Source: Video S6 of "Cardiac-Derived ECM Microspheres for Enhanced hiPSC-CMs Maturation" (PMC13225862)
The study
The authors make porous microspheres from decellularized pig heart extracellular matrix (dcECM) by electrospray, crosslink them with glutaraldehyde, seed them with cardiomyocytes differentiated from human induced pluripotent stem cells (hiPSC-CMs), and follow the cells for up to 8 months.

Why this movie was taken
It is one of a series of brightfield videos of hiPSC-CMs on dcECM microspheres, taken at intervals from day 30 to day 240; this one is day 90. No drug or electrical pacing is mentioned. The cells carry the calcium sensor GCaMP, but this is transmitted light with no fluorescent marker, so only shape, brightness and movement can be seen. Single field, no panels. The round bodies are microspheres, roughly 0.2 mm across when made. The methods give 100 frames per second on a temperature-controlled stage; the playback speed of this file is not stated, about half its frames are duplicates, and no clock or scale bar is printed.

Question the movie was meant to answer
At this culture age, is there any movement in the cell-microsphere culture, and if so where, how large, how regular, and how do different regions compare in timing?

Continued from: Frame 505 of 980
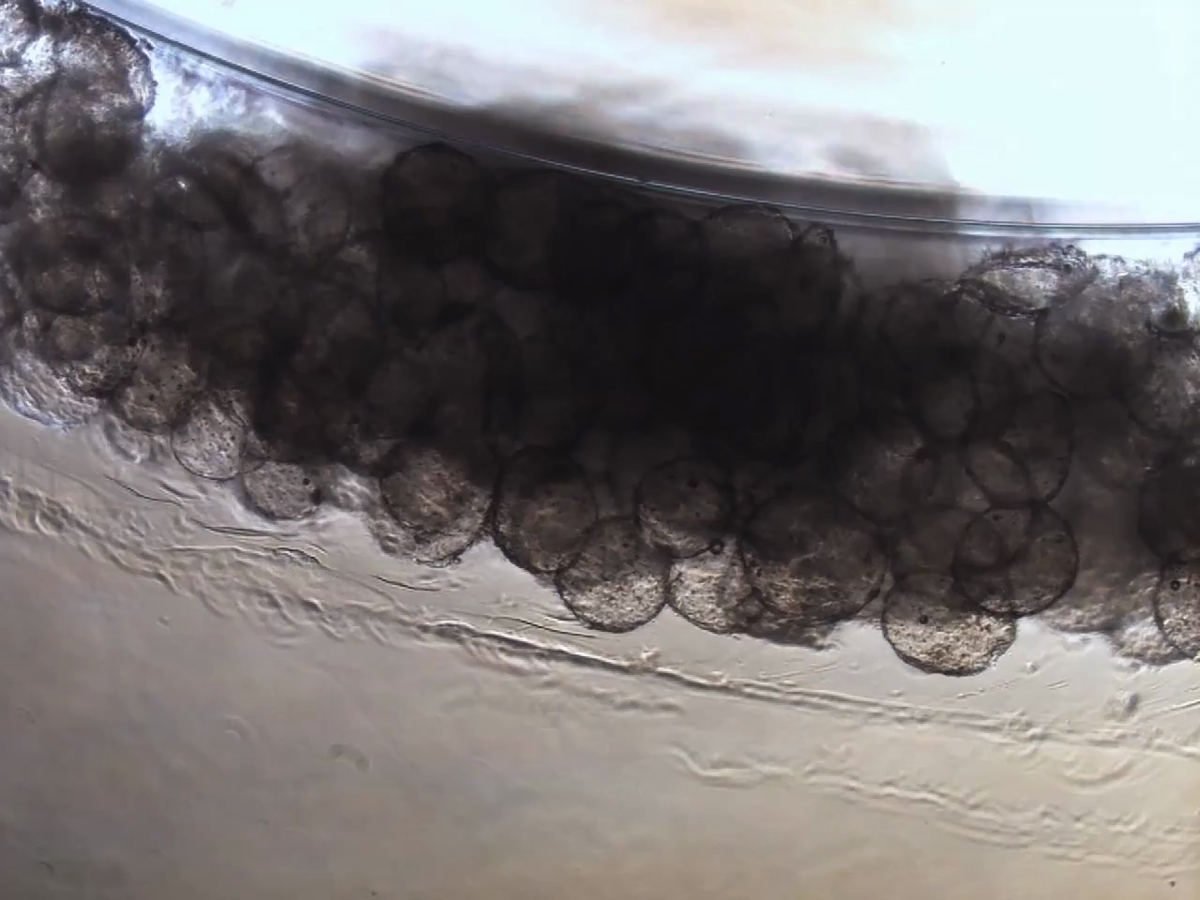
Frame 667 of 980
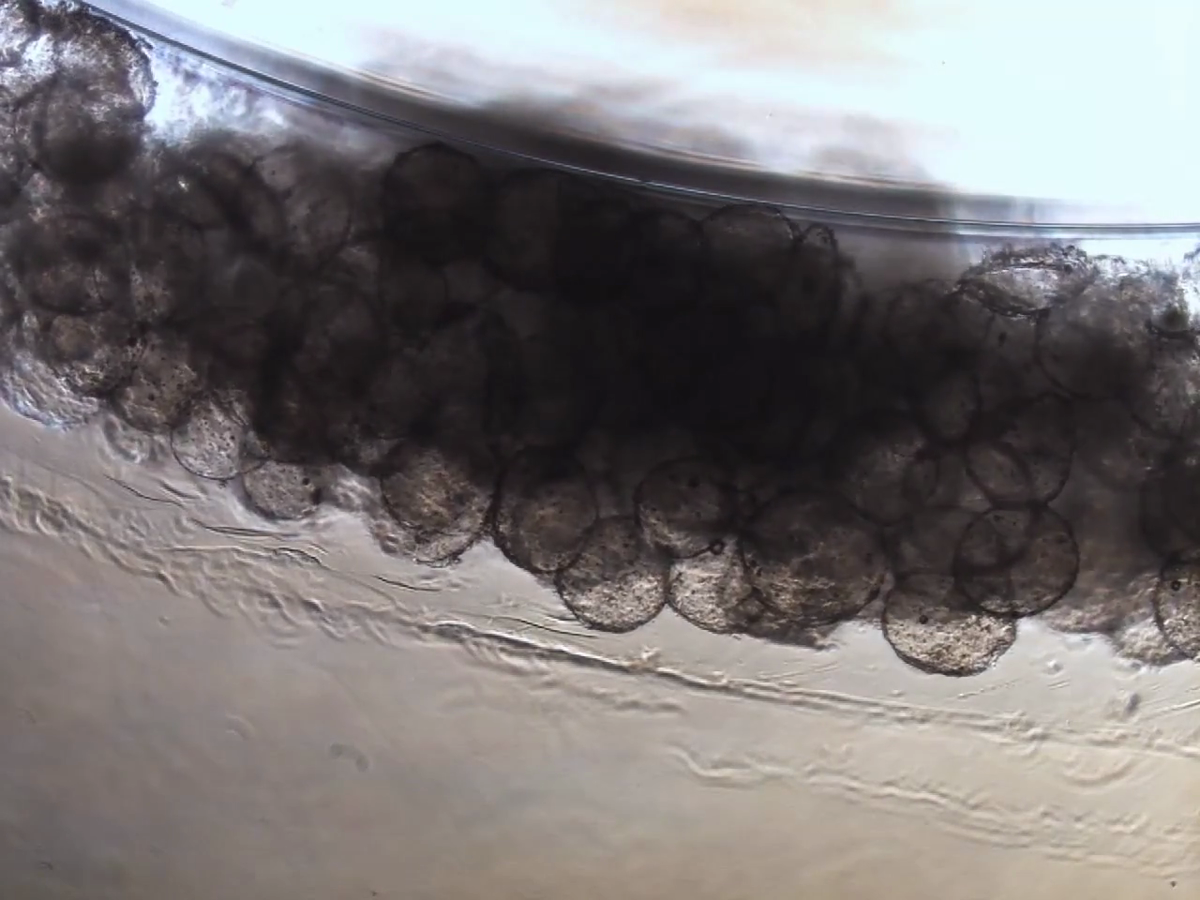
The cardiomyocytes are still beating, about 21 more cycles at seven to eight frames each, and the tissue shows no lasting change: microspheres beside the core, along the free margin and at the far end rest almost exactly where they did before, with the same neighbours and contacts. The crosslinked matrix therefore still recovers elastically after many more pulls.

In the latest beat, the overlapping cluster is drawn toward the core by about 6% of a diameter and the flattened microsphere near the wall by about 4%, then both return to rest. The other side of the core takes part, later and less. As the cluster starts to move, the margin spheres beyond its neighbour edge toward it by about 1%; one image later they and the rest of the margin have swung along the band by 1–3%. Peak pulls across this interval match earlier ones, so there is no sign of fatigue.

The tissue sits near rest in well over half the sampled moments, which fits a short twitch between longer diastolic pauses. All the beats fit one repeating waveform with little timing scatter, so the rhythm is regular, although its rate in seconds remains unknown.

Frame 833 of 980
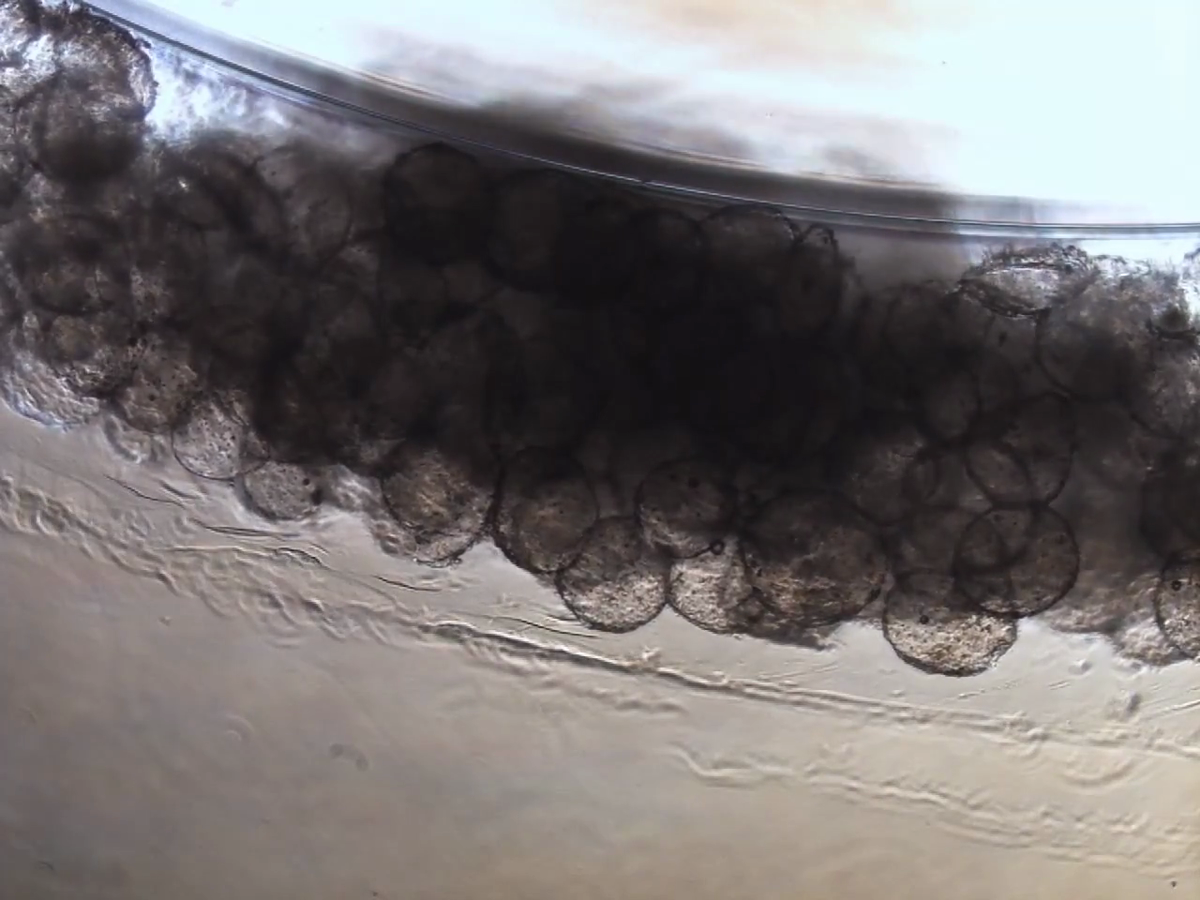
The cardiomyocytes are still beating against matrix that gives the pull back: at rest the microspheres near the core, along the free margin and at the far end keep the same places and contacts as before.

In the latest beat the movement is steeply graded. The lowest margin microsphere and the overlapping one above it are pulled toward the core by roughly 9–10% of a diameter, the next by about 6%, and the flattened microsphere near the wall by about 5%. The large neighbour on the core side moves about 4%, mostly toward the wall, so the pulled spheres close in on it. Beyond it, margin spheres move the opposite way, toward the cluster, by about 2%, while the far end has barely started. The tissue therefore converges on the region around that neighbour. This places at least part of the shortening there, probably in cells bridging the spheres, and not only deep in the core.

The tissue goes from rest to near-peak pull between successive distinct images and is almost back one image later. A single beat is too coarsely sampled to compare contraction with relaxation speed, and a larger sampled excursion need not mean greater force.

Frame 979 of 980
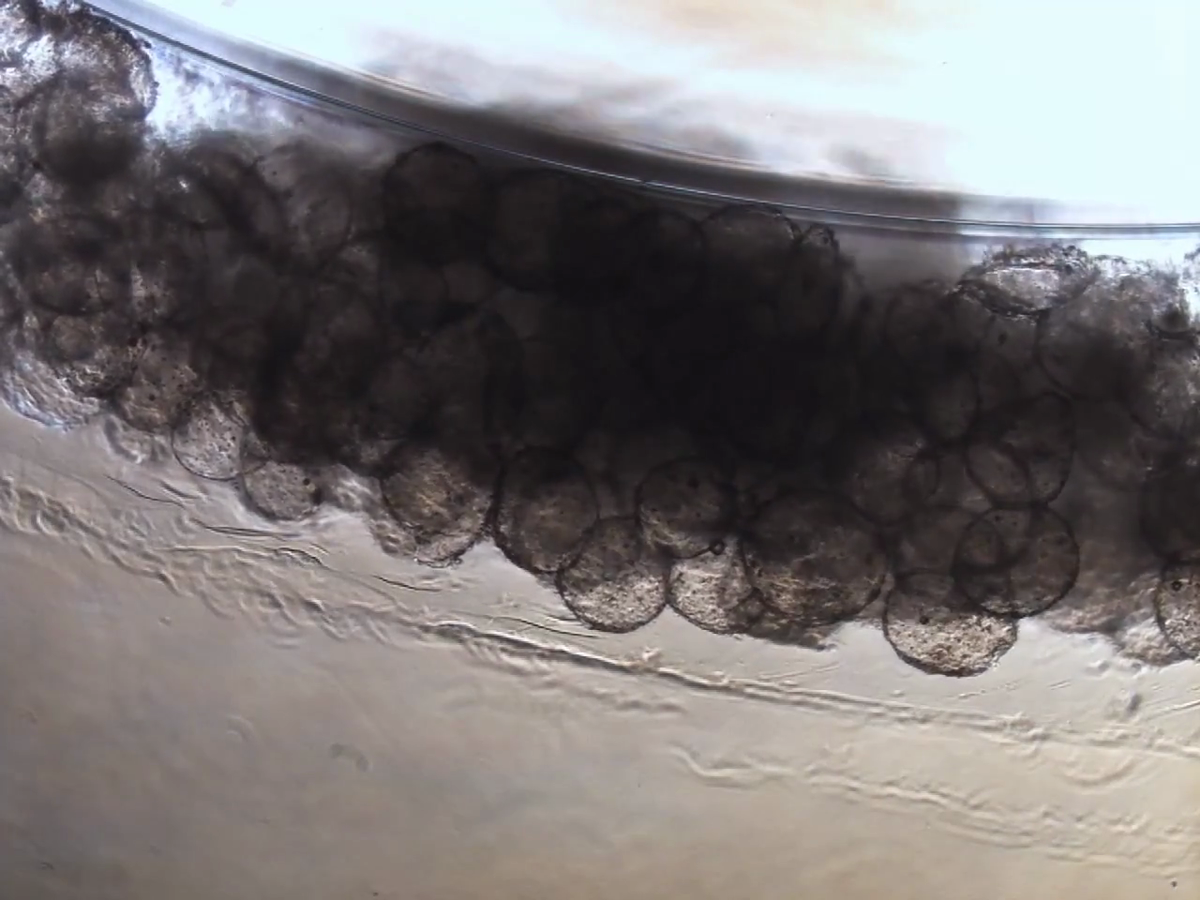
The cardiomyocytes are still beating at the end of the recording, and the tissue rests almost exactly where it did before. The crosslinked matrix has therefore taken repeated loading without visible slippage, compaction or loss of contacts.

The last beat is caught in two successive stages. First the overlapping microsphere and the lowest one at the margin are pulled toward the core by about 5% of a diameter, their core-side neighbour shifts about 2% toward the wall, and the spheres beyond it move toward them; the far end has scarcely moved. In the next image the cluster is still pulled in, but the spheres beyond the neighbour have reversed by about 4% of a diameter, and the far end, the outer spheres and the flattened sphere near the wall have all followed along the band by 2–4%. Contraction thus starts around the cluster and its neighbour, and the rest of the band moves later.

The beat has lengthened slightly, from about 7.3 frames early on to 7.7 now, with no pause. At day 90, contraction is regular and strongest at one site, and the regions move in a repeatable order. Conduction would explain that order, but it is not measured here.

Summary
At day 90, hiPSC-derived cardiomyocytes very probably beat spontaneously and regularly within a packed band of heart-matrix microspheres. When they shorten they pull neighbouring spheres together, and the crosslinked matrix recoils as they relax. The cells are not resolved, so their activity is inferred from sphere movement. The first pull was clear by frame 7 and reversed by frame 9. About 130 beats follow one another to the end, one every 7.3 frames early and 7.7 late, a slowing of about 5%. The cluster beside the dense core is pulled about 8–10% of a sphere diameter at peak, near 20 µm if spheres are still 0.2 mm; smaller values come from images caught off peak. Other regions move 1–5%. Spheres kept their outlines, neighbours and contacts through frame 979, with no compaction or fatigue. A slow offset of about 2–3% is mostly field drift, since floor marks creep too. At 100 frames per second the rate would be implausibly fast, so real times cannot be given.

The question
Largely answered, except for real time. Movement is clear and involves the whole band: the cluster beside the core moves most, the flattened sphere near the wall and the core-side neighbour about 4–5%, the far end about 2%. The rhythm is regular: beats fall within about 4% of a cycle of a slowly changing period, with none dropped. Timing differs between regions. The cluster and its neighbour start first. Much of the margin across the core and the far end reaches half its excursion about a tenth of a cycle later, and the far end peaks about a sixth of a cycle later. Single beats show the same order (frames 331–333, 661–663, 975–977). Rate in seconds, conduction velocity and electrical coupling remain unanswered.

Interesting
1. Early in each beat, spheres on both sides close on the cluster's core-side neighbour (frames 829, 975). Contractile cells may bridge spheres there. Fairly sure of the convergence, moderately of the cause; sarcomere staining with confocal imaging, or cutting the bridge, would test it.

2. Margin spheres beyond that neighbour first move toward the cluster, then reverse as the far end moves. Two contracting regions firing in sequence would explain this better than one region tugging a passive band. Sure of the reversal, moderately of the interpretation. GCaMP imaging of the same field would show whether a calcium wave runs in that order, and a gap-junction blocker would test whether the regions share excitation.

3. A small dark body leaves the edge of the lowest margin sphere around frame 200 and travels steadily outward over the floor, nearly a sphere diameter by frame 979. Field drift explains only a few percent of this. It may be a loose particle carried by fluid, or a detached cell; any beat-timed jitter is weak. Tracer beads with and without a myosin inhibitor such as blebbistatin would test whether beating drives the flow.

